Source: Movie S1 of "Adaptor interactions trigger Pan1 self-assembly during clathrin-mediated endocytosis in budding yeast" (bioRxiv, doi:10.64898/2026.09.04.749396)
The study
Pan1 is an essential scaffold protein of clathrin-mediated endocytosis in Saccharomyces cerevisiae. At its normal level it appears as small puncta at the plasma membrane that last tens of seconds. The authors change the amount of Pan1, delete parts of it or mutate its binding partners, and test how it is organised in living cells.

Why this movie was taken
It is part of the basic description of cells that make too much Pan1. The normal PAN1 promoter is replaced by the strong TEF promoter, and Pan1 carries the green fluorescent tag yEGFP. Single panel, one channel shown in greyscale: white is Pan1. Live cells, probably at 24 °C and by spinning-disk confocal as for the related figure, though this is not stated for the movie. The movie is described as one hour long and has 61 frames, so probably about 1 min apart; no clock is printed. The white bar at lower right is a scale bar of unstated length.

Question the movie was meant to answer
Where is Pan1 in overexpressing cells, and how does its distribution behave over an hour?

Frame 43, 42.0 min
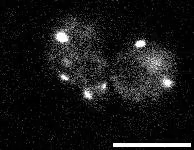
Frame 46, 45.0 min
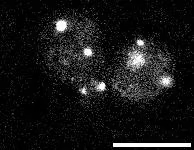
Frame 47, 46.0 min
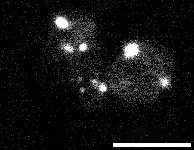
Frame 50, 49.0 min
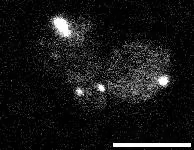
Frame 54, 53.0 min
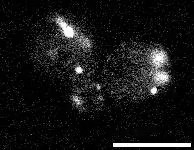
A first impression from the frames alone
One large body disappears and almost the whole cell fills with even haze, which then clears from the upper half only. Seen: the very bright compact body at 46 min is absent at 48 min, when haze is brighter and unusually even across the cell. By 49 min the upper half is dimmer, while the lower half stays hazy and the lower-edge body is larger. Inference: this looks like a dissolution pulse that briefly raises the free Pan1 pool, followed by recapture at a surviving site. It is the clearest event here against a permanently solid aggregate. It also contrasts with other losses, where haze stays beside the old site, so there may be two disassembly modes: to freely mixing protein, or to small slow clusters. Saturation of the bright body prevents a strict mass balance.

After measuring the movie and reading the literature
A Pan1 body vanishes; its cell's haze brightens
Once, in one of two yeast cells making too much Pan1, the largest Pan1 body was lost from view between two frames while the dim Pan1 signal rose across that cell only, which may mean that the body dissolved, but a single focal plane cannot prove it and most other losses of bodies in the movie brought no such rise.

Pan1 is a scaffold of yeast endocytosis; when overproduced it gathers into large bright bodies. The first reader proposed that one body in the right-hand cell dissolved, filled the cell with haze and was recaptured.

What cannot be tested comes first: there is one focal plane, one frame a minute and a saturated body, so no z-stack or mass balance is possible. The test that could be run for a general rule went against it. With matched pixels, haze rose in only 4 of 15 losses of body signal in the two cells, and fell in 2.

The event itself is in the pixels, once. The omitted frame at 47 min shows the body larger (213 to 349 px) and broader; one frame later it is gone. Away from all bodies the right-cell haze rose by 15.4±2.8, alike in both halves, while the left cell changed by -0.2±1.8; it is the largest of 60 steps, the next being 7.8. Background rose by up to 2.8, so part may be display offset. Clipped body signal fell from 86k to 16k while the clipped cell total went from 209k to 203k. The haze was not exceptionally even (about 19th of 61). The upper half then dimmed by 11.9±2.4; the lower brightened near the growing body and stayed flat further off. That body grew from 12.4k to 35.1k in four frames.

Dissolution with partial recapture remains the best single reading of this event, at about 50%, and is inferred. Leaving the focal plane is the main rival, about 35%: 11 of 15 losses brought no clear haze rise, the body widened first, and Fig. 1D shows a body blurring. Against it, haze rose far from the old site and no local halo appeared. The fall in haze before the loss was shared with the left cell, so it is no evidence of uptake. Two disassembly modes cannot be argued from one event, and the cause is untested.

The preprint already reports fission, fusion and Abp1-linked dissolution but no haze pulse in Figs 1-4, 6, S1 or S2 or the passages read. The nearest paper opened, on Ede1 condensates, shows closely similar bodies. What remains is one candidate case of a known kind, worth fast unsaturated z-stacks with Abp1 in a second colour.

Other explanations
1. The body left the focal plane and the haze changed because of a vacuole shift, tilt or ordinary fluctuation, about 35%. For: 11 of 15 losses brought no clear rise, as exit from the plane would give; the body widened before loss; Fig. 1D shows a body blurring within a 24 s strip; 1 min sampling. There is a gradient: +25.6±5.2 at 20-28 px from the old site. Against: +14.6±3.7 still at 44 px or more, where defocused light should be weak; background near the cell rose no more than far away (+2.2 and +2.8), so no local halo; lower-right body steady (12.4k to 12.7k), though the neck body dropped 13.1k to 10.1k.
2. Break-up into pieces too small or out of plane to see, about 10%; overlaps with dissolution.
3. Display scaling or bleach correction as sole cause, about 5%. For: background rises in the same interval and both cells drop together at 46 to 47. Against: left-cell haze and total did not follow at 48 to 49 (28.8 to 29.0; 238k to 233k).
4. Drift or repeated frames: rejected.

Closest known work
Nearest: PMC9064294 (passages opened), Ede1 condensates in yeast. Same: overproduced endocytic scaffold, long-lived bodies with fission and fusion, Abp1 present at fission, exchange with cytosol, reversible loss at 37 °C. Differs: Ede1, buffered cytosol; no spontaneous haze pulse in the passages read. What is left as new is one candidate event for Pan1: a body's loss coinciding with a rise in its cell's haze.
Source preprint (opened in parts): dissolution events in Pan1-overproducing cells, no cytosolic time course.
PMC9477739 (passages opened): worm cortical condensates grow, switch to disassembly and dissolve; other proteins, about 10 s scale.
PMC4299599 (passages opened): endocytic proteins return to the cytoplasm for reuse; Ede1 aggregates on overexpression.
PMC11920827 (abstract only): stimulus-driven dissolution of proteasome condensates.

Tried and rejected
General rule that loss of a body raises haze: 4 of 15 losses up by more than 2 SE, 2 of 15 down. Gains of body over 15k: haze down in 4 of 12 and up in 0 (right), down in 3 of 8 and up in 2 (left). Haze falling only in the right cell as the body grew: at 46-47 the left fell equally. Whole-movie inverse relation: weak in the right cell once pixels are matched. 'Unusually even': about 19th of 61. Gain change alone, local halo, drift and repeated frames: see rivals. The first ellipse fit hit its search limit; its upper/lower values were replaced. Mass balance: not possible.

